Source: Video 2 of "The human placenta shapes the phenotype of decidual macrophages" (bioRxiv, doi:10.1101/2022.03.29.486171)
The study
The authors compare macrophages from two regions of first-trimester human decidua (6–10 weeks, elective terminations): decidua basalis, where the placenta implants, and decidua parietalis, which has no contact with the placenta. They compare gene expression, secretion and behaviour in culture.

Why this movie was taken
It is one of a pair used to compare motility in vitro. This one should show macrophages from decidua basalis (decBAMs); Video 1 shows those from decidua parietalis (decPAMs). Macrophages are defined as CD45+CD14+CD163+CD206+ and were seeded at 250,000 cells/ml in decidua culture medium, with no added treatment. Single panel, greyscale transmitted light, no fluorescent marker described. Images were taken every 5 min for 24 h at 37°C and 5% CO2 on an automated live-cell imager; hours 12–24 were used for tracking. No clock is printed, and which part of the recording the file covers is not stated (about 145 distinct frames would be about 12 h at that interval). Scale bar 200 µm. The paper does not identify individual cells in the frames.

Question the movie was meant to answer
How, and how much, do isolated decidua basalis macrophages move in culture?

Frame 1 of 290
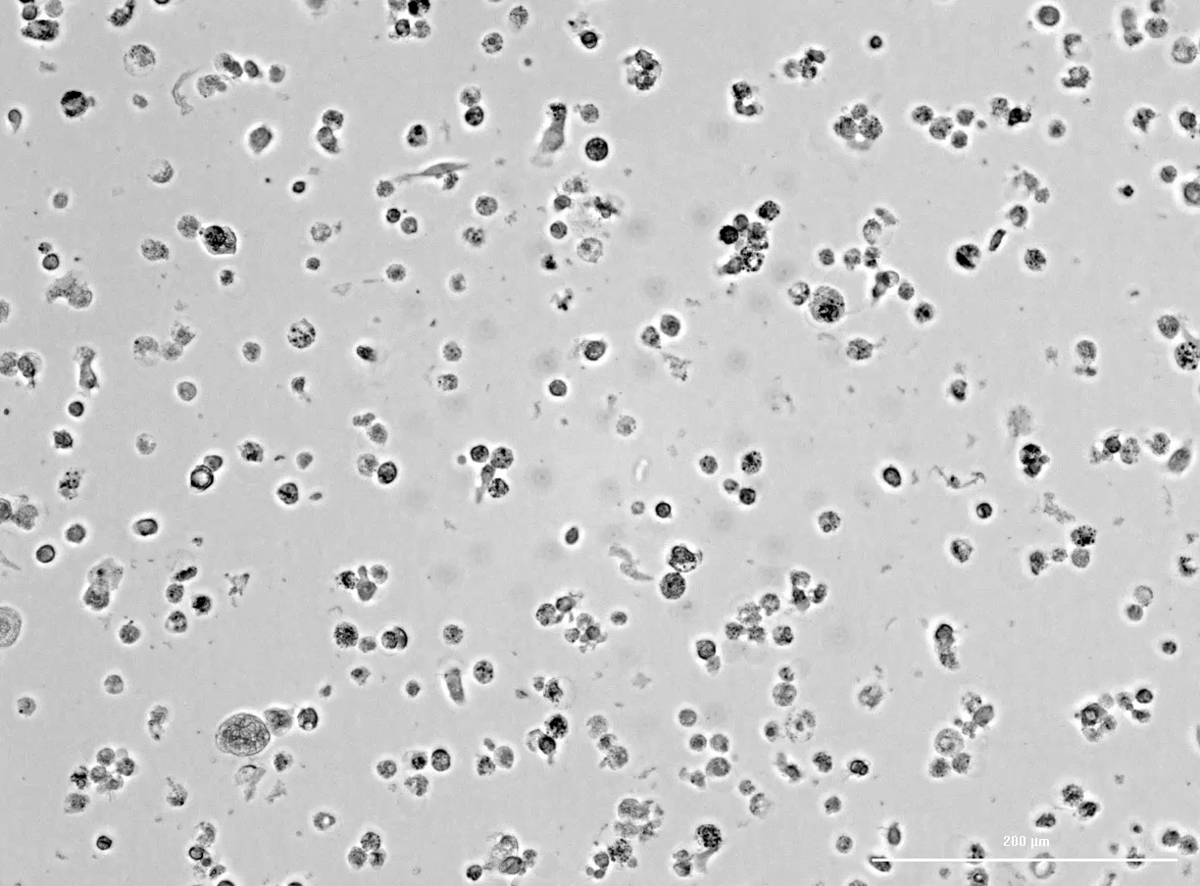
These are macrophages isolated from first-trimester decidua basalis, the maternal tissue that the placenta invades. Macrophages in tissue patrol, engulf dying cells and debris, and signal to their neighbours. In general they crawl by pushing out actin-rich lamellipodia, gripping through integrins and pulling the rear forward with myosin. With placental contact and tissue matrix removed and no chemoattractant added, the movie probes how much motility the cells sustain on their own on a flat surface.

At this moment most cells are rounded, roughly 12–16 µm across, alone or in small clusters, so few are strongly spread. A minority are elongated or drawn out into tails or thin processes, the shape expected of adherent, polarised cells, though one frame cannot show who is crawling. Many have dark granules or vacuoles, probably lysosomes and ingested material, which fits a phagocytic cell; some granular cells could instead be dying. A few reach 30 µm or more and may be heavily loaded or fused macrophages, or another decidual cell type. Ragged fragments lie between the cells, potential phagocytic cargo. Without a marker, neither identity nor viability is certain, and rounded cells could be resting, loosely attached or dead; movement will help separate these.

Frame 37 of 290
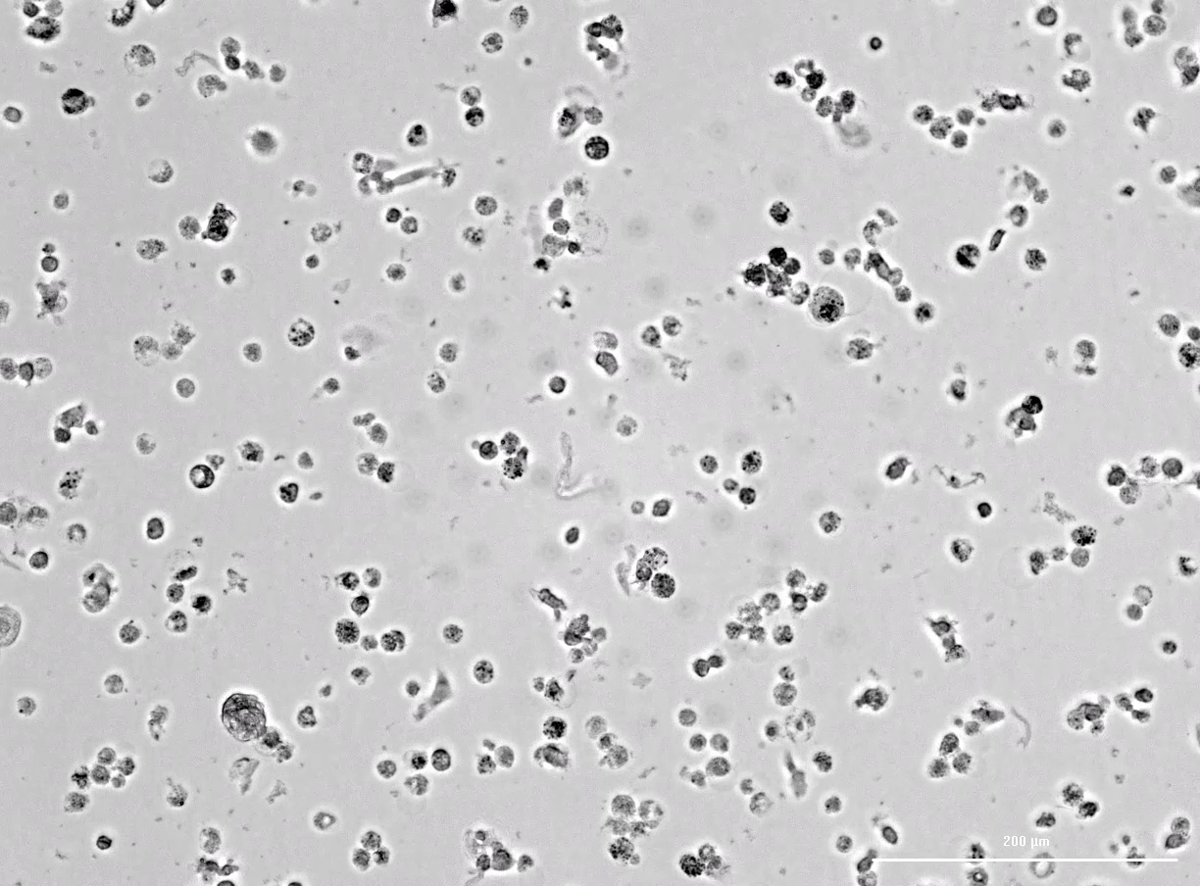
A minority of cells is actively crawling while most rounded cells hold their positions, so motility here is very uneven. If images are 5 min apart and each is shown twice, this is roughly 90 min. The movers are mainly pale, thinly spread cells, and some seem to carry others: the thin crescent beneath a four-cell cluster near the top broadened into a lamella as a second group joined, so the first note probably undercounted spread cells hidden by rounded neighbours. The dark cluster left one cell behind and travelled about 30 µm to the large granular cell, which stayed put. Probably, adherent cells are pulling attached cells by actin-myosin traction; engulfment cannot be concluded.

A cell hidden in a central granular group stretched out some 40 µm, then withdrew, more like probing than sustained travel. The largest cell, oval from the start, turned through about a right angle with little net displacement, as the small cells touching it moved round its side. Near the bottom a pale cell swelled a clear balloon about 30 µm wide that was gone by the end, so it was either reversible or turned out of view. At the very end a twisted, frayed strand sinks into focus near the centre, too passive in arrival to be a crawling cell and probably matrix. Immobile cells may be resting or dead.

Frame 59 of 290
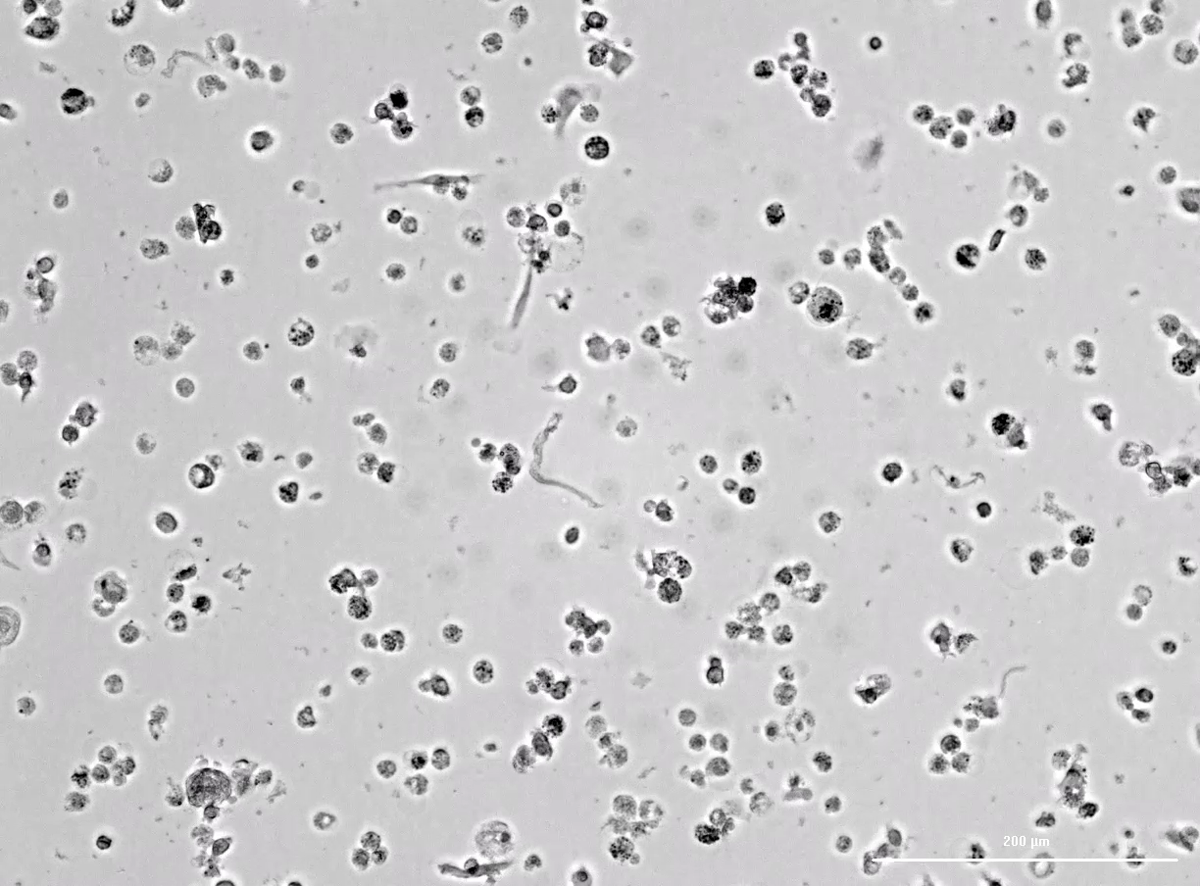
A mobile minority keeps changing shape and rearranging its neighbours over roughly 55 min (at the assumed interval), while many rounded cells stay put. The largest cell, previously almost stationary, shifts about 50 µm with smaller cells clinging to it, mostly in the middle of the interval, then only jostles. That burst suggests pulling by attached cells, although its own contraction could contribute. The dark cluster touches the pale cell on the flank of the large granular cell, lets go and touches it again before pulling away and compacting, so that contact was reversible and did not end in engulfment.

Near the top, the broad pale cell separates from its rounded neighbours and remains spread alone, consistent with looser cell–cell attachment. A central spindle, partly hidden among rounded cells, extends at both ends to roughly 120 µm, then draws in one end, leaving the opposite process extended. Probably, actin-driven extension alternates with myosin-driven retraction, so much activity is probing or reshaping rather than sustained travel; this spindle could also be a stromal cell. Beside it, the bent strand finishes settling out of the medium and lies still, twisted and frayed, which fits a matrix fibre rather than a spindle-shaped cell.

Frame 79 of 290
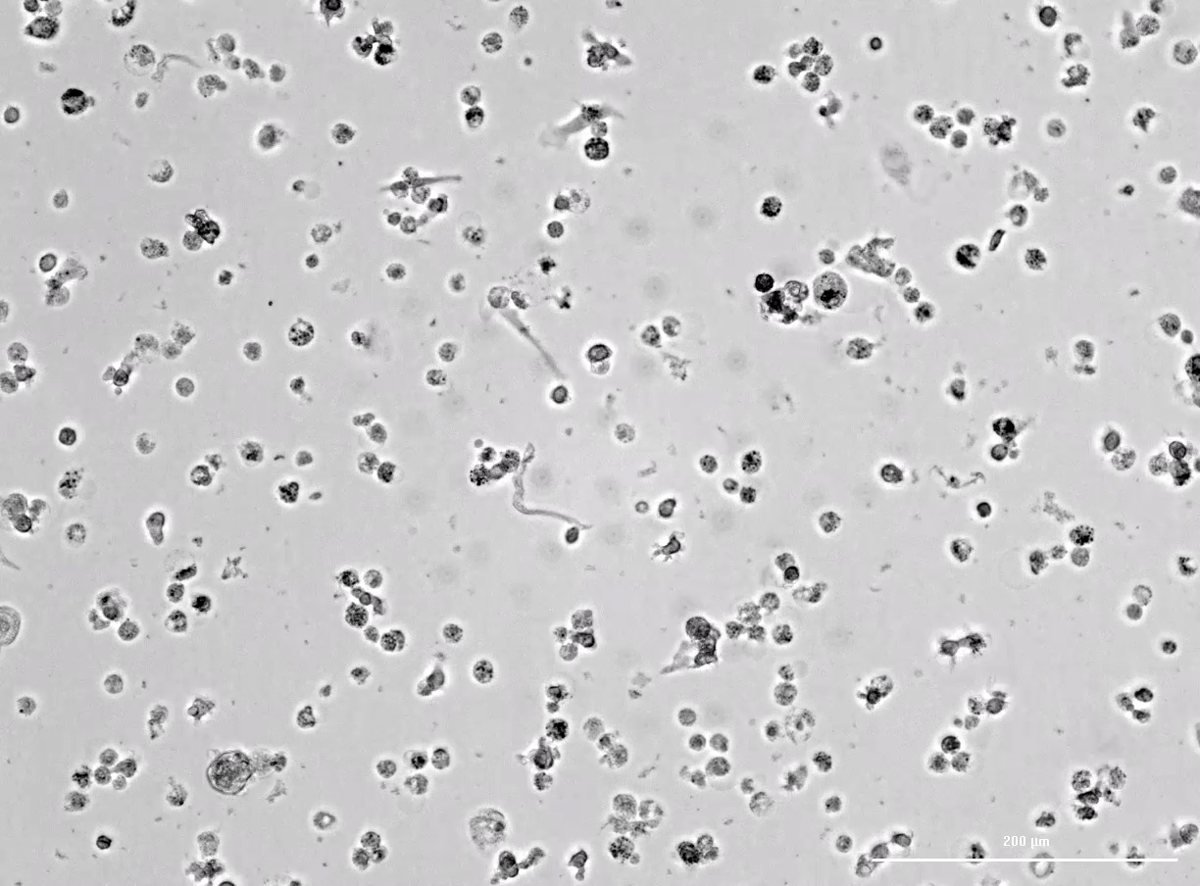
The active minority keeps making and breaking contacts over about 50 min (at the assumed interval), while most rounded cells stay put. The dark cluster returns about 30 µm to the large granular cell and rearranges against it, so their separation was temporary. This could be contact-dependent attraction or chance re-encounter.

The central spindle withdraws its process early, and a thin-walled, speckled remnant beside it is hauled about 40 µm along with its companions, probably the husk of a dead cell that stays attached without being engulfed. The spindle then extends another process roughly 60 µm long in a new direction, a way of changing direction by rear contraction followed by a new actin-rich protrusion. The bent strand is touched by the rounded group beside it, where a hidden cell spreads against it; the strand swings and ends about 25 µm from where it lay, so it is probably being pulled.

Below them, a compact group travels about 45 µm with a broad, spread sheet at one edge, suggesting that an adherent cell hauls its companions. The largest cell moves little as one small neighbour crawls off on its own, keeping a pair attached on the other side.

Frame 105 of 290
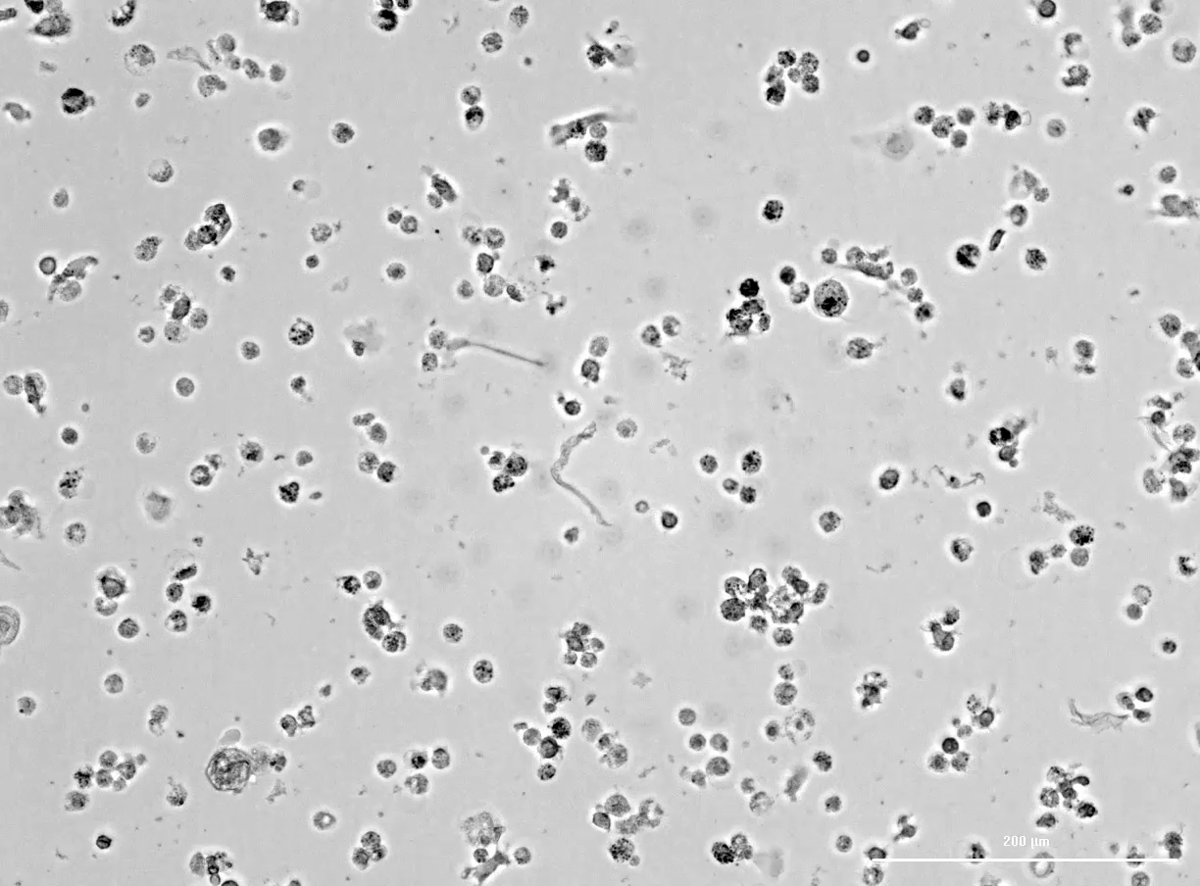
The active minority keeps exchanging partners over about 65 min (at the assumed interval), with rounded cells both aggregating and separating. The compact group draws in its spread sheet early, joins its neighbours and tightens into a clump of more than a dozen cells, probably through adhesion combined with traction from hidden spread cells. The dark cluster again moves off from the large granular cell by roughly 25 µm, leaving two cells on that cell's flank, so repeated contact still produces neither lasting attachment nor visible engulfment.

The central spindle shows a clearer crawling cycle. Its broad end advances about 45 µm while its thin end first lengthens and then holds, stretching the cell to over 100 µm; the thin end then pulls back about 45 µm within some 10 min. Delayed adhesion release followed by myosin contraction would explain this, and suggests that the process I called a new protrusion serves partly as a trailing tail. The rounded group lets go of the bent strand, which swings aside with its lower end nearly fixed, while a cell hidden in that group extends and withdraws a process on the other side. Many isolated round cells remain stationary.

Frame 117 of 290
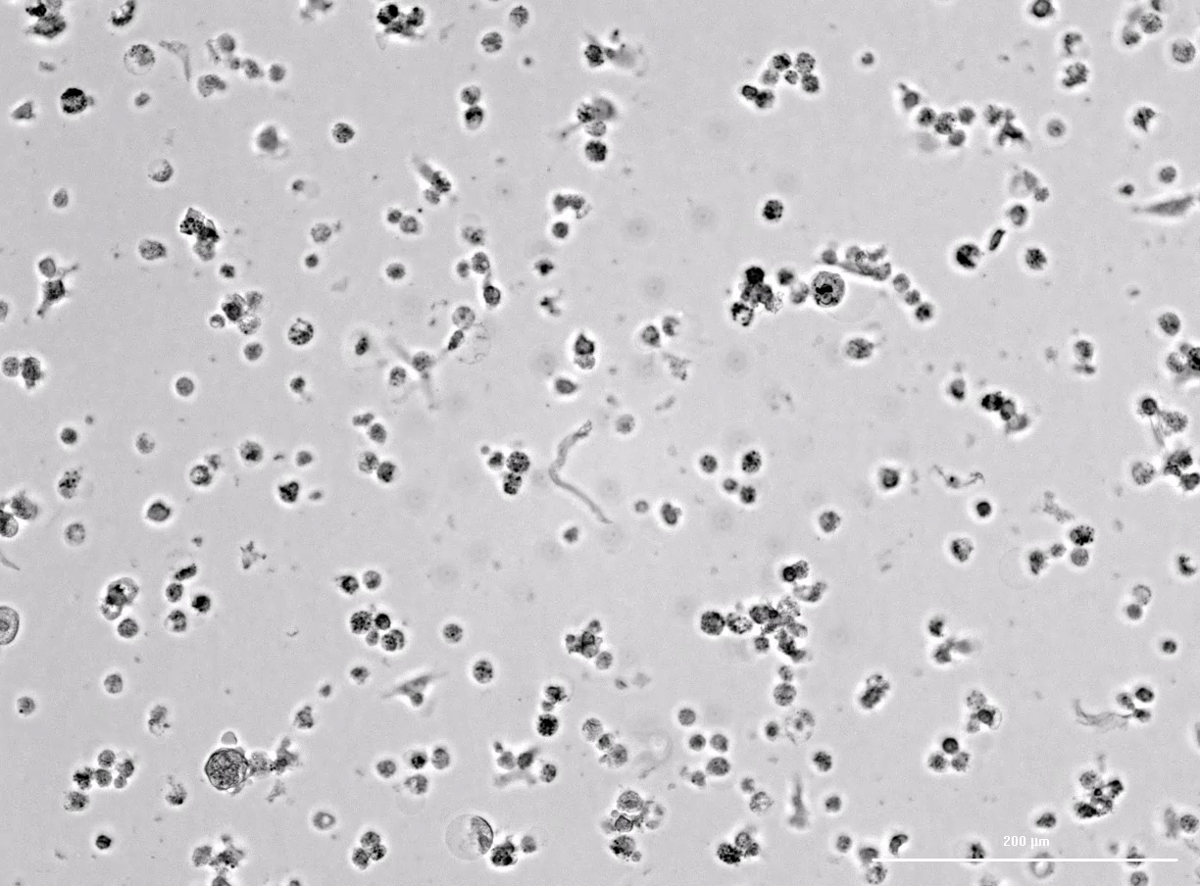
The active minority keeps crawling and reshaping over about 30 min (at the assumed interval), and some of it handles damaged cells. Near the bottom, the pale, vacuolated cell that swelled early in the movie balloons again within about 5 min, to a clear dome about 30 µm wide with its granular contents pushed to one side. Recurrence in one cell favours a large bleb, or a long-lasting swelling that turns in and out of view, over a fresh bursting; water entry through a failing membrane remains possible without a viability dye. The thin-walled, speckled remnant near the central groups, present since early on, is carried about another 35 µm with the cells attached to it.

The central spindle abruptly loses its 60 µm process within about 5 min, and a many-armed cell later occupies its neighbourhood. If they are the same cell, contraction was followed by probing in several directions. The large clump lengthens and releases a small group, so its earlier tightening was temporary. The dark cluster again closes in on the large granular cell, whose dark patches have been there from the start. In the lower half, a pale cell carrying a round companion spreads into an elongated, pointed form. The bent strand lies still.

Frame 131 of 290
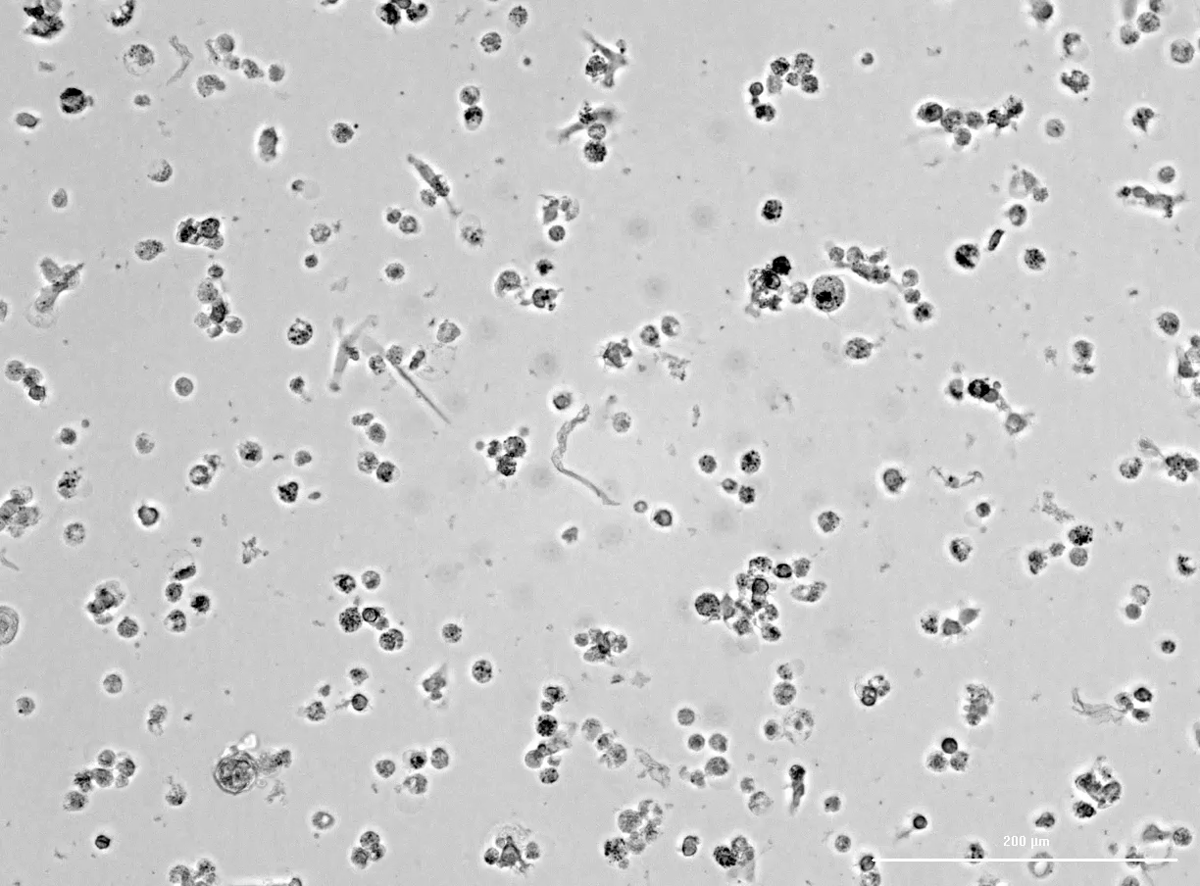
The active minority keeps re-polarising over about 35 min (at the assumed interval). The many-armed cell gathers its activity into one axis: a process lengthens steadily to about 55 µm and thins, while a broad, branched form spreads on the opposite side. If that is one cell, a new front is pulling away from a trailing tail, but the intervening rounded cells could hide two. The multipolar cell lower down draws in its arms, so that spreading was brief.

The largest cell turns paler and swirled inside, a look it has already shown and lost several times, so rotation or focus explains it better than injury. Smooth, clear bodies at its rim keep changing place and may be small attached cells or vesicles rather than blebs. The balloon persists beside a spread cell, then its outline is lost as the two merge into one group. This could be clearance by a macrophage, collapse or bleb recovery; uptake is not shown.

The dark cluster swings away from the large granular cell and then edges back to it, while the big clump tightens, then loosens again. The bent strand barely moves.

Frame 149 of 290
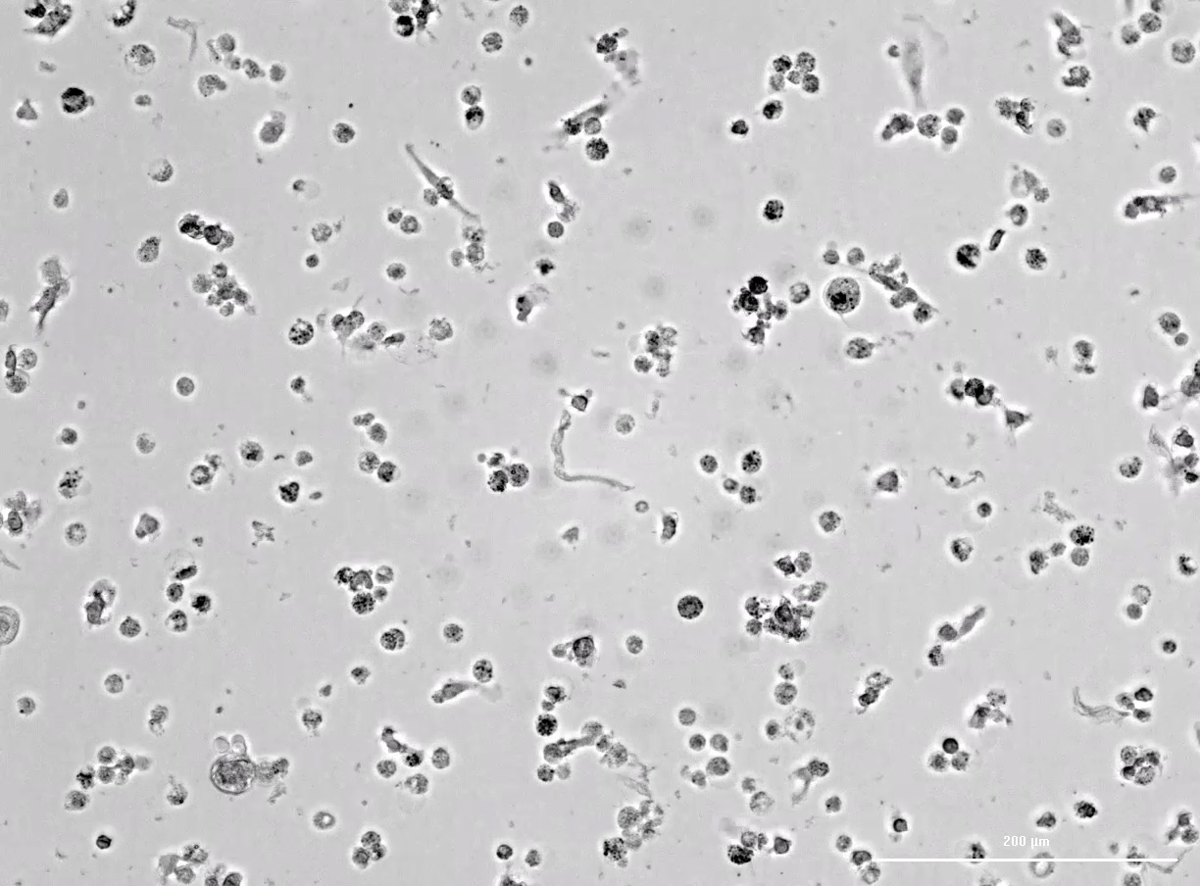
The active minority keeps cycling between spreading and contraction over about 45 min (at the assumed interval), and cells that looked rounded are joining it. Near the top, a broad fan-shaped cell crawls out of the chain of round cells late in the interval, reaching about 60 µm as the chain splits. This again suggests that spread cells lie hidden beneath rounded companions and move them.

The central straight process disappears within about 5 min and the branched form folds into a loose group, leaving the one-cell question open. Nearby, a granular cell moves about 25 µm and joins two others, while a small cell leaves that neighbourhood, crawls some distance alone as a compact, then elongated body and turns back, so solo movement also occurs.

Another small cell settles against the top of the bent strand and sends processes along it, and the strand's lower tip swings upward, as a light, flexible fibre would when tugged at one end. The dark cluster touches the large granular cell, then retreats. The smooth, clear bodies at the rim of the largest cell lift away and regroup, which fits attached small bodies better than blebs of its own membrane.

